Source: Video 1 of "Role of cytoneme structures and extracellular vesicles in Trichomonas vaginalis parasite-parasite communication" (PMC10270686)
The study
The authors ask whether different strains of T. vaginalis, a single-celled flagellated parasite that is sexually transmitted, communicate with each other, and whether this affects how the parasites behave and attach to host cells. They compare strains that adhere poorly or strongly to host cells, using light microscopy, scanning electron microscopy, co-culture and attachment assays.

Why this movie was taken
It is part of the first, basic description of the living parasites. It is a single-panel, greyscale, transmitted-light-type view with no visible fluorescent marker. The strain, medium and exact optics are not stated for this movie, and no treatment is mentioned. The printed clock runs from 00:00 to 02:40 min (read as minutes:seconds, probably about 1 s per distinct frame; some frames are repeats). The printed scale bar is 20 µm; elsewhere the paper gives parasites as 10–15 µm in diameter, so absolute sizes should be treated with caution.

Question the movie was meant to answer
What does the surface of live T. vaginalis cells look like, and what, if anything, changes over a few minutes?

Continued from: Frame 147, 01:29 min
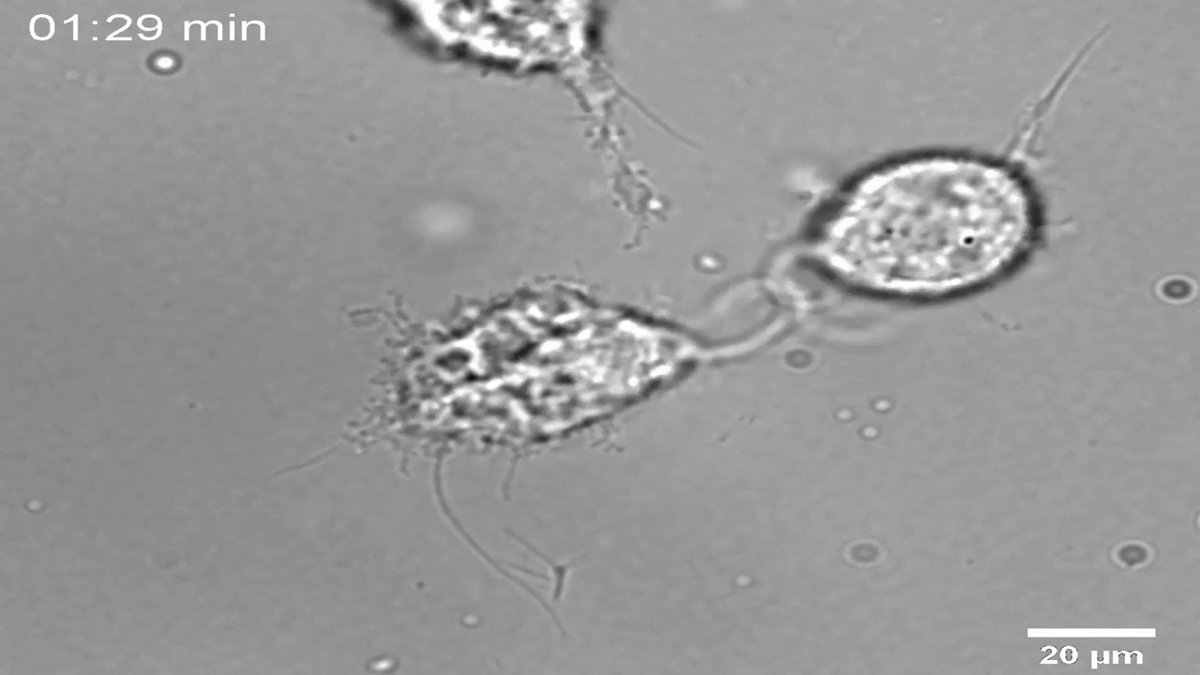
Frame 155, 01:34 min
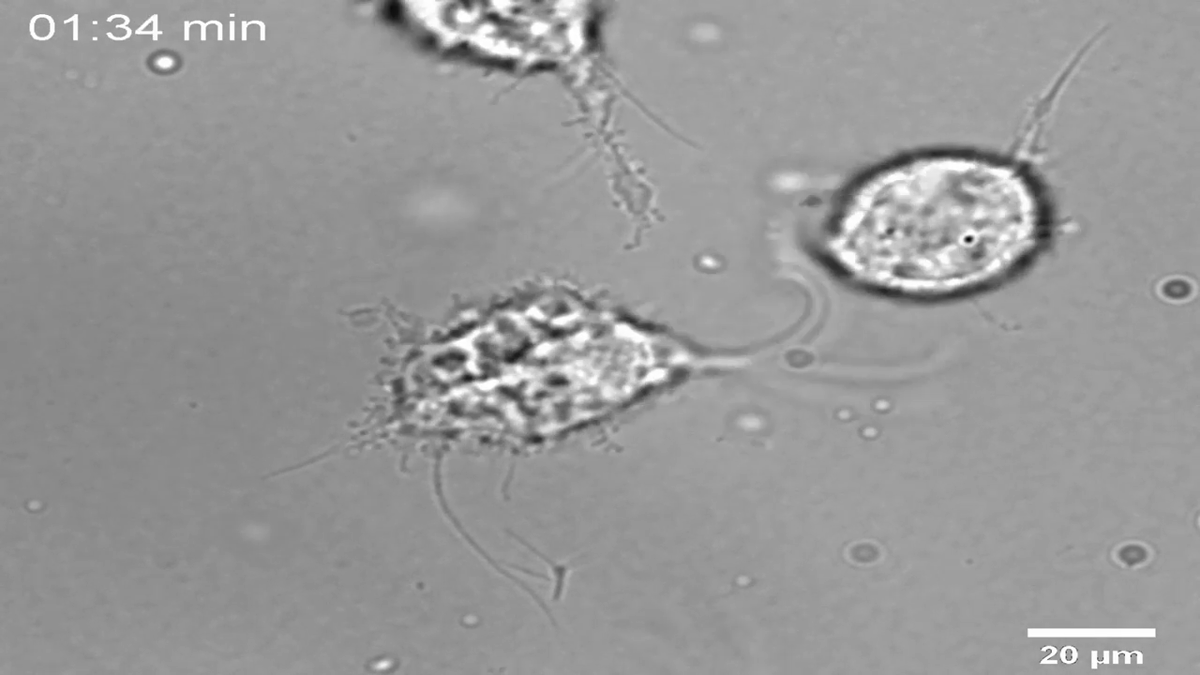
The central cell and its neighbour break flagellar contact again, and both bodies spring back at the same moment. Their anterior bundles are tightly crossed at 90 s, with the cells more than 3 µm closer than at rest. By 91 s the central cell's flagella loop back, its neighbour's fold beneath its own body, and the gap has widened by about 2 µm; the neighbour moves about 1.3 µm and the central cell somewhat less. The neighbour's tether tip stays fixed. This paired timing fits relief from a mutual pull.

Both cells then settle back over the next few seconds as beating continues. The neighbour's flagella reach straight forward and fan apart at 93 s while the central cell's are curled. By 94 s the central cell's unroll, some hooking up toward the neighbour's tip and another probably passing beneath it, and neither body moves forward, so proximity without entanglement does not draw the cells together.

Fine spikes become clear along the partly visible cell's process and lower margin from about 92 s, with blurred straight streaks beside them. The spikes are probably short surface protrusions and the streaks its own flagella, though a small height change could have brought either into view. The central cell's fringe and rear threads persist.

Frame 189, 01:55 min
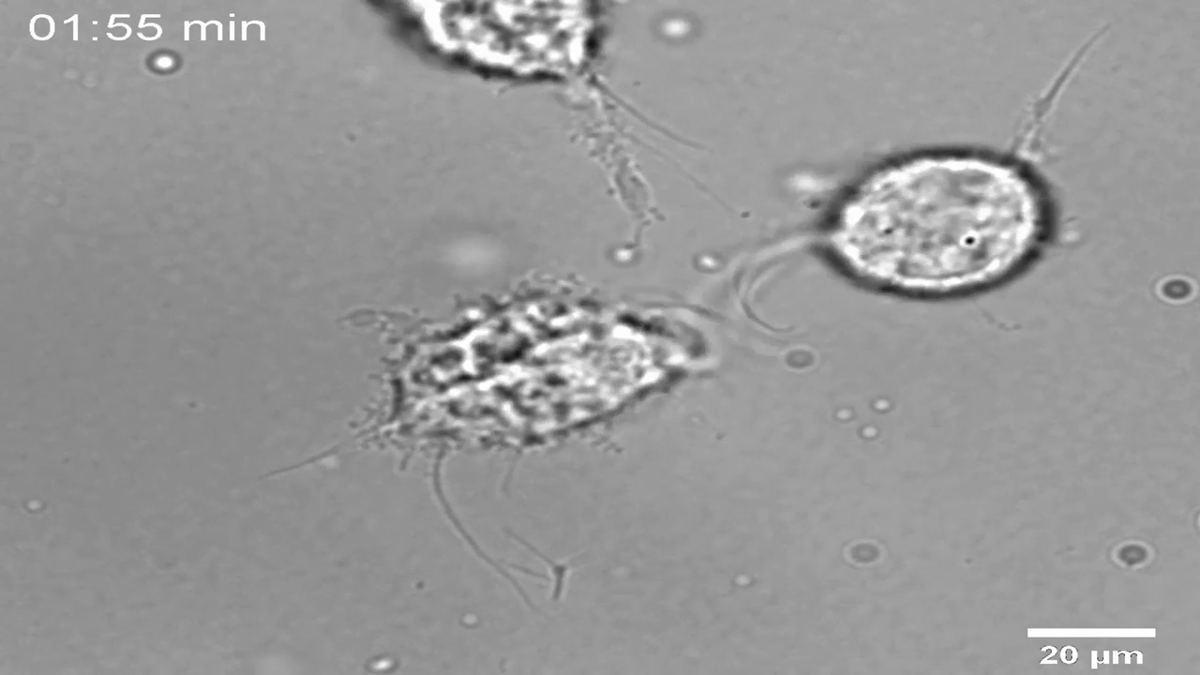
The two parasites keep cycling their anterior flagella through contact and release, and their bodies answer only the tight joins. Both sets are folded back and fully apart at 98 s, and fan loosely into each other at 101 s without moving the bodies. Strands that join the tips at 102 and 108 s bring both cells closer, by about 1.5 µm together or slightly less, and each time they relax within the next few seconds. By 111 s the central cell's flagella arch upward and its neighbour's lie beneath its own body. At 115 s the neighbour reaches forward while the central cell's curl back along its flank, again without a shift.

The main slower change is on the partly visible cell. From about 105 s a fine thread becomes visible beside its process, lying beyond the straight thread already there, and it is seen over an increasing length until 115 s, when a small dark particle sits at its far end. It is probably a thin, flexible protrusion extending or being drawn out, with a captured particle or a swelling at the tip. Part of the apparent lengthening could be the thread tilting into focus. The base of the process also looks thinner. The central cell's fringe persists.

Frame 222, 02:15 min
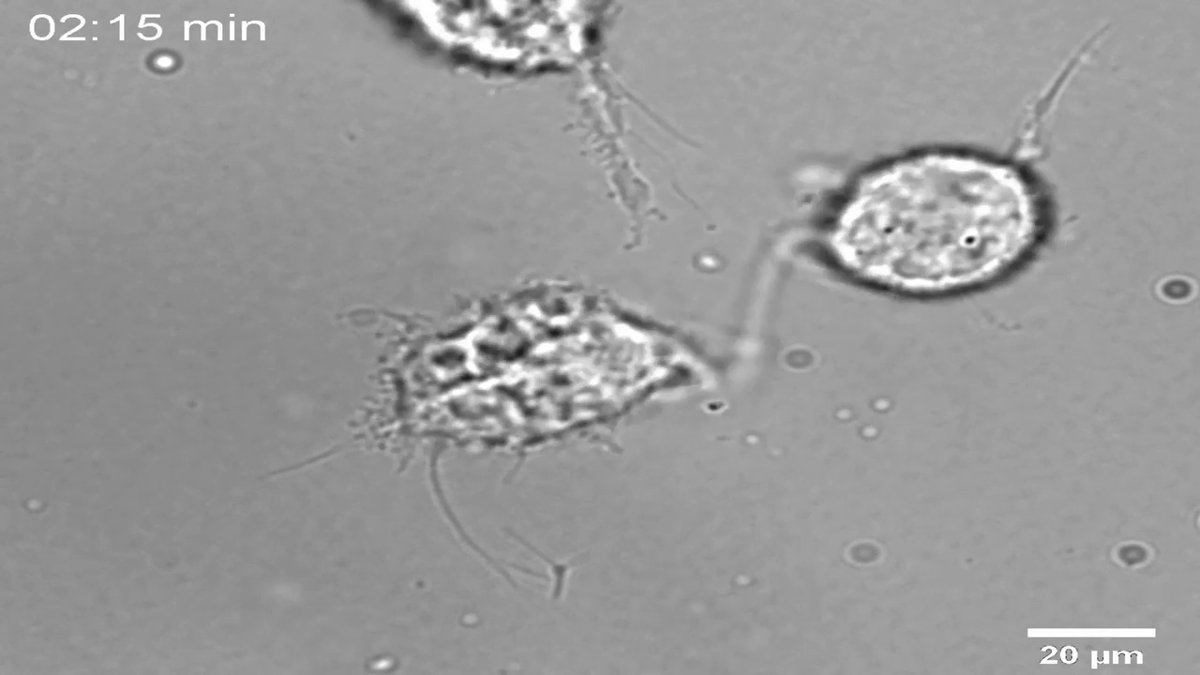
The two parasites' flagella go through repeated release and contact, with only modest movement of the bodies, while the partly visible cell's new thread waves in the medium. The flagella are clearly apart at 121 s, the central cell's looped and its neighbour's folded around its own tip. They interlace at 124 s and join again at 126 and 128 s, with both cells drawing together by about 1 µm, then come apart at 133 s. At 135 s one thick strand runs almost straight between the anterior tips, with a sharp bend near each, and the bodies are only just starting to close. Flagella lying side by side probably form it; adhesion or tension cannot be judged from one moment.

The fine thread beside the partly visible cell's process changes curvature every few seconds, and the small particle moves with its far end, going in and out of focus. Coupled movement shows that the particle is probably attached and that the thread is a flexible, free-ended extension rather than a substrate-bound fibre. Its bending is slow and irregular compared with the flagella. The process itself is distinct and knobbly along its base.

The central cell's short rear thread is clearly shorter than at 110 s. The neighbour's tether and bright flank body persist.

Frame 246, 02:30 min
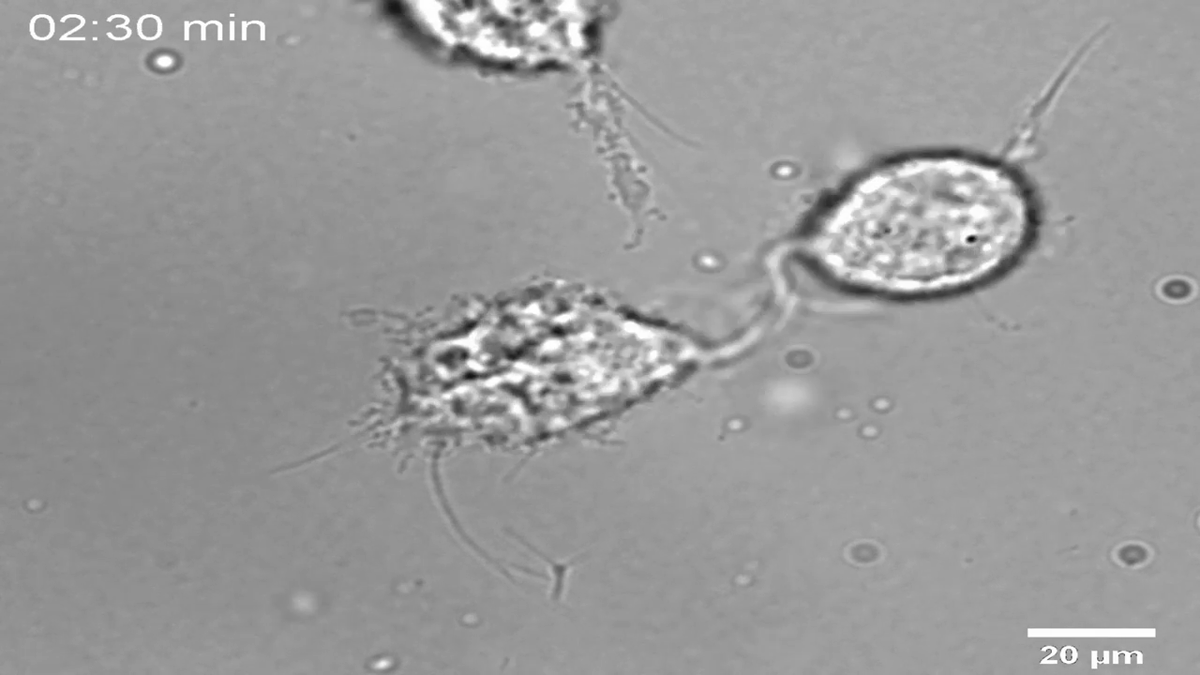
The two anchored parasites entangle repeatedly, and each tight join draws both of them together. The straight strand opens into a chain-like tangle over 136-138 s as the cells close by about 2.4 µm on the printed scale; they spring back at 139 s, and at 140 s the neighbour's flagella fan into separate arcs. Smaller paired movements accompany joins at 142 and 145 s. The bodies close again at 148 s, ease at 149 s, and at 150 s, with a bent strand between the tips, are about 3 µm closer than at rest.

At 150 s the neighbour has moved forward by about 1.3 µm in one second, and its anterior end is more tapered; the central cell also moves toward it. Its rear fibres are exposed while its tether tip stays fixed. Matched movement of both cells favours a mutual pull; a bent strand can still carry force if its flagella are actively bending or hooked.

The partly visible cell's fine thread is last distinct around 146 s and is gone from view by 150 s, through retraction, release or loss of focus. The neighbour's bright flank body is much fainter, through defocus, retraction or loss. The central cell's short rear thread is now about half its starting length.

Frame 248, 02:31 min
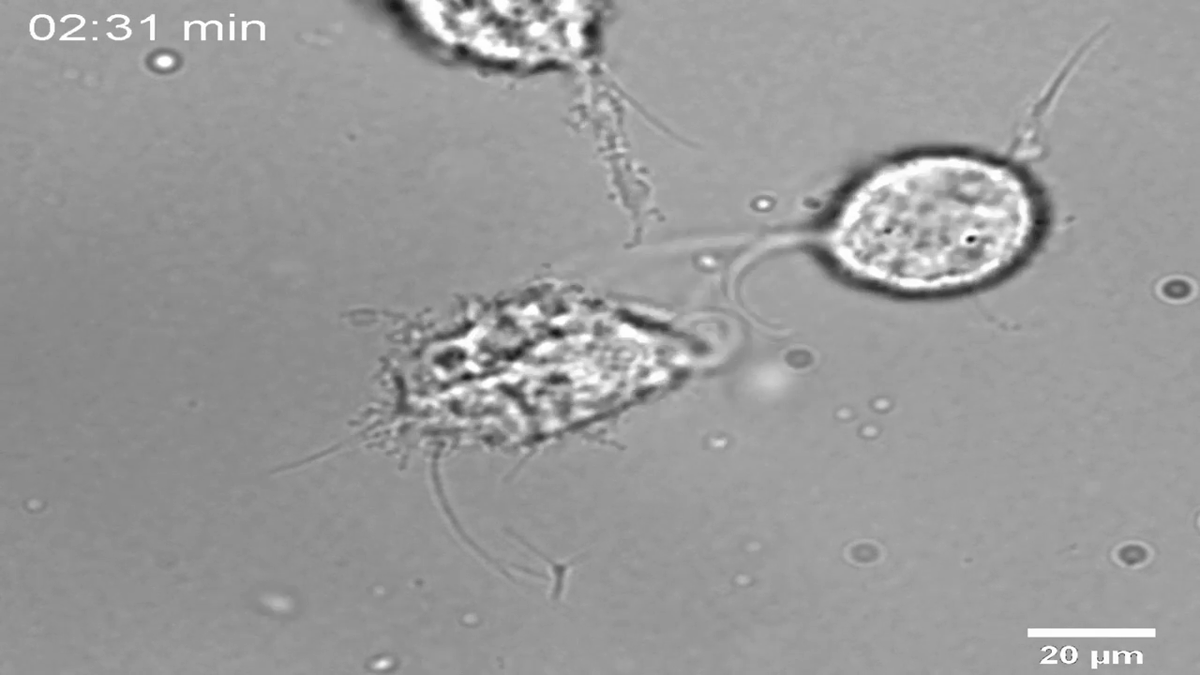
The two parasites release their flagella within a second, and both bodies relax apart as the strand disappears. The central cell's flagella are now coiled tightly around its own tip, while the neighbour's separate into one long filament reaching out past the central cell's upper flank and another bent in a hook. The strand was therefore another temporary alignment.

The neighbour shifts back by about 1.2 µm on the printed scale, and its drawn-out anterior end becomes rounder, while the tether tip stays fixed. The central cell moves back in the same second by a little over half as much, so the gap widens by nearly 2 µm. Loss of the taper together with opposite recoil of the two cells makes a pull through the flagella the most economical reading, with each deformed, anchored body springing back. Both cells' flagella also changed stroke, so altered thrust cannot be excluded.

The bright flank body is no longer distinguishable, though defocus could hide it. The central cell's fringe and rear threads are unchanged over this second.

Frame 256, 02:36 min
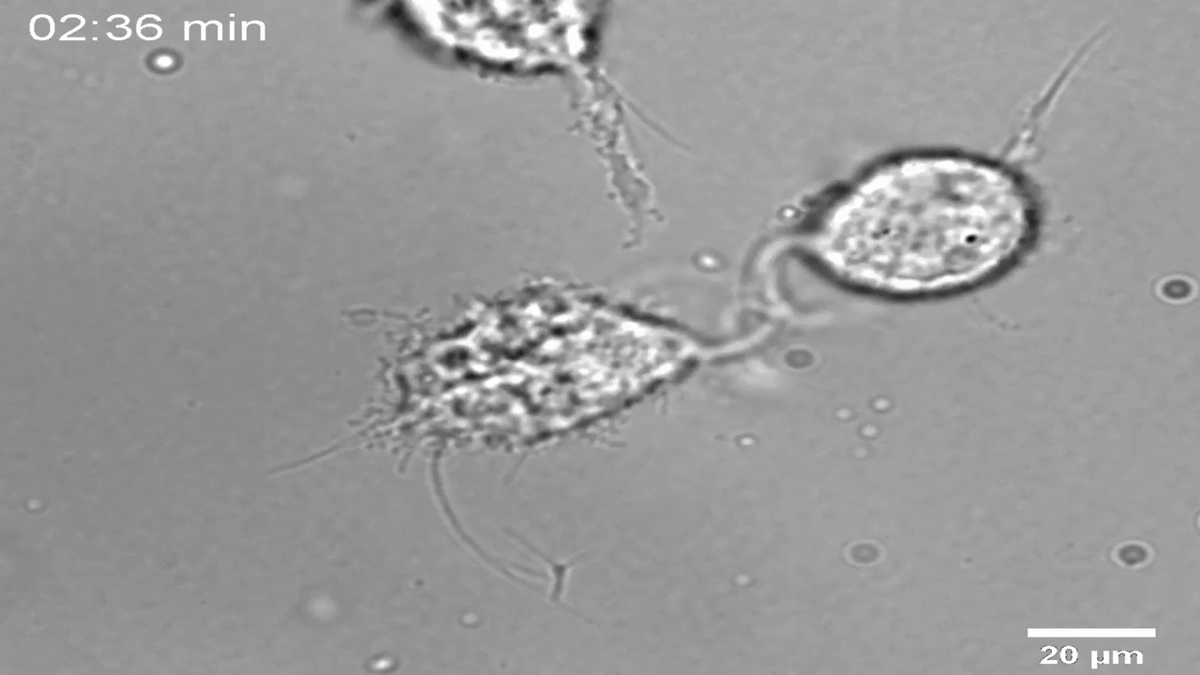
The two parasites cycle through contact, release and contact again, and both anchored bodies move in step. Their flagella interlace at 153 s, when the neighbour has come forward by about 1.2 µm on the printed scale and the central cell toward it by somewhat less. By 154 s the central cell's flagella are drawn in around a blunter tip, while the neighbour's fan forward in several straight filaments, one crossing the partly visible cell's process without visibly displacing it, and both bodies move back. Contact resumes at 155 s in a coiled pattern, and the cells close again through 156 s, to about 3 µm nearer than at rest.

The paired advance and retreat is strong support for a mutual pull through entangled flagella: a stroke by either cell alone would not move its partner toward it each time. The pull also builds over successive seconds of contact, as bending flagella tighten their hold. The quick release still argues against a lasting bridge, and whether adhesion adds to mechanical snagging cannot be seen.

A dark shoulder on the neighbour's anterior flank comes and goes, possibly its undulating membrane or the remains of the earlier flank body. The central cell's fringe and rear threads persist.

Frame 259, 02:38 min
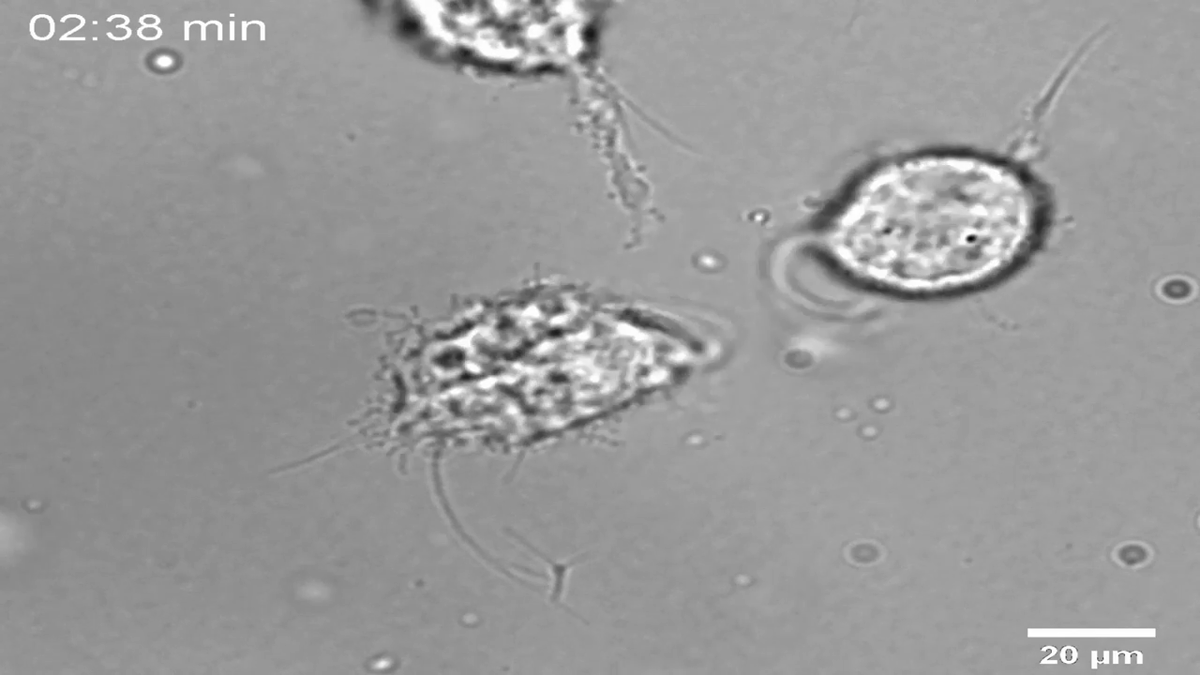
The two parasites hold their flagellar tangle for one more second, then release completely, and both recoil. At 157 s the bundles are still interlaced, the neighbour's bent more sharply, and the cells are nearly 4 µm closer than at rest, matching their closest approach at 33 s. By 158 s no strand remains: the central cell's flagella fold back along its upper flank, while the neighbour's curl beneath its own body in a smooth arc. The neighbour has moved back by about 1.6 µm on the printed scale, with its tether tip fixed; the central cell has retreated by nearly 1 µm, and its drawn-out tip has become blunter.

Shape change and displacement in both cells together fit elastic recoil from a mutual pull, though both also reversed their stroke at that moment. Fast, complete release again argues against a lasting bridge.

The dark shoulder on the neighbour's anterior flank is reduced to a small projection. A tiny body beside it moves away as the cell retreats, so it is probably a loose particle or vesicle. The central cell's fringe and rear threads persist.

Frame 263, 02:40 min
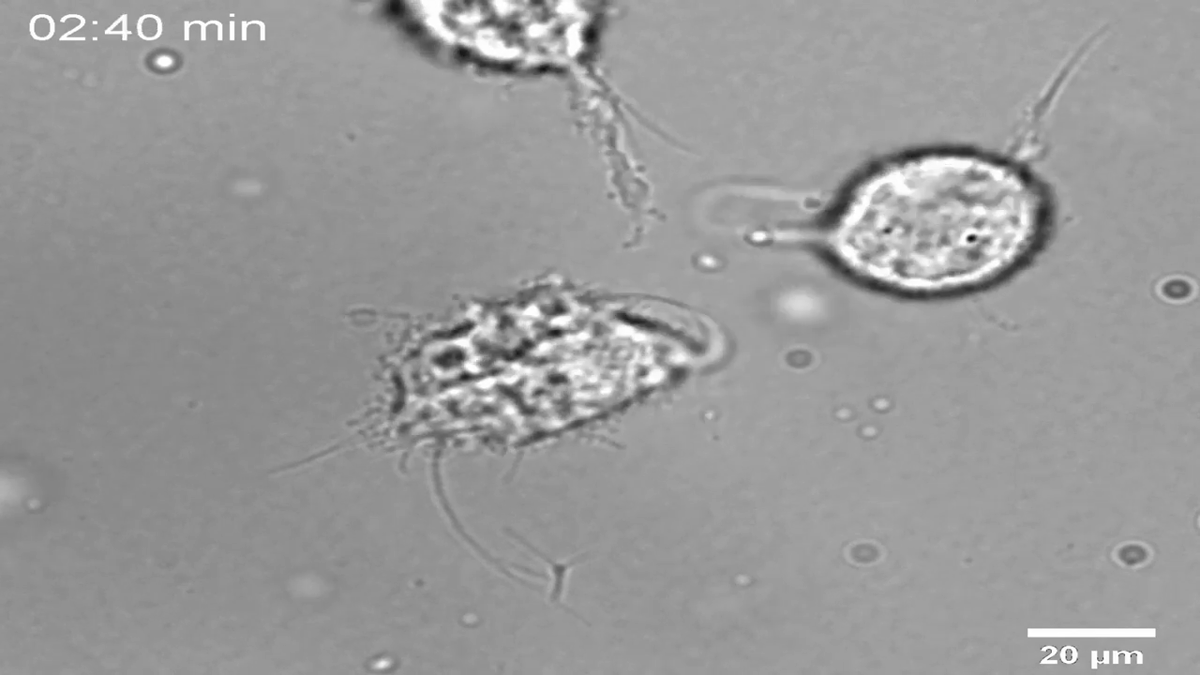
The two parasites make and break flagellar contact once more within two seconds, this time without drawing together. At 159 s the central cell's flagella curl into a ring in the gap, while one of the neighbour's bends down onto its edge and another reaches past, near the partly visible cell's process. By 160 s they are fully apart: the central cell's arch back over its flank, and one of the neighbour's makes a hairpin. Both bodies simply continue to settle back by a fraction of a micrometre. Loose contact without a forward shift shows that overlap alone need not pull the cells; a pull probably requires tight entanglement between the two tips.

The bright knob on the neighbour's straight filament is probably the loose particle, stirred or carried by the beat, rather than a flagellar swelling.

The central cell's fringe, its shortened rear thread and long curved thread, and the neighbour's tether are all present at the end. Over these minutes anchored parasites kept extensive, uneven surface projections, some of them slowly changing, while their flagella repeatedly entangled and released without forming a visible lasting bridge.

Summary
The *T. vaginalis* cells stay anchored while their anterior flagella beat and their surfaces remain drawn out into projections. Two facing cells sweep flagella through the gap between them throughout. The flagella engage repeatedly (30-33, 60, 78, 90, 138, 150 and 157 s) and come fully apart between times (44, 71, 80, 98, 121 and 160 s), so no lasting bridge is shown. Each tight join draws both cells together, by up to about 3.7 µm on the printed scale, and both recoil on release, while the neighbour's tether tip stays fixed. Loose overlap (77, 101, 159 s) moves neither. This paired movement, seen from the first quarter-minute onward, strongly suggests a mutual pull through entangled flagella.

Surface structures change more slowly. The central cell's fringe persists as a whole while its fine pattern alters over tens of seconds, one rear thread shortens, and the partly visible cell shows a new flexible thread from about 105 to 146 s. The neighbour's out-of-focus flank body appears at 40 s, flexes from second to second and has faded by 150 s.

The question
The movie answers it partly. The surface is not smooth and varies between cells: the central cell has a dense fringe and long threads, the partly visible cell has a knobbly process, and the neighbour looks smoother but has a tapering tether. Flagella change within a second; most other projections last the whole 160 s. Clear slower changes are the shortening rear thread and the transient thread. The long curved rear thread mainly swings and leaves focus at its far end, so growth is not shown. In other work, thin filopodia- and cytoneme-like projections are described on this species by electron microscopy [PMC12500116], and the study's second movie applies the name cytoneme to extensions of a strain called CDC1132; straight, tapering processes there resemble the neighbour's. Composition, function and strain cannot be judged here.

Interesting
1. Anchored cells tug each other through entangled flagella. The two bodies' movements toward and away from each other match second by second (correlation about 0.93), and their gap averages roughly 1.5 µm narrower than at rest when the tips are joined, against 0.1 µm when the flagella are apart. Confidence is high for the paired movement and moderate to high for a pull; adhesion versus snagging is open. Flagellar contact has been proposed to help parasites recognise and approach each other [PMC10747464], and connections through flagella have been imaged in fixed cells [PMC8630684]. One frame per second cannot resolve the beat, so high-speed imaging with labelled flagella is needed.

2. The central cell's short rear thread withdraws to about half its length, losing a tip knob by 68 s, while a Y-shaped strand beyond it stays in place. A retraction fibre may be withdrawing from a substrate-bound remnant. Confidence is moderate to high for the shortening and low for the cause. Membrane and actin labels, with an actin inhibitor, could separate these.

3. The partly visible cell's transient thread carries a small particle that moves with its far end (115-145 s), so it is flexible and free-ended. It could be a protrusion that captured a particle, or one with a tip swelling or vesicle; focus may affect its apparent growth and loss. Confidence is moderate. Three-dimensional membrane imaging and vesicle tracking would tell.

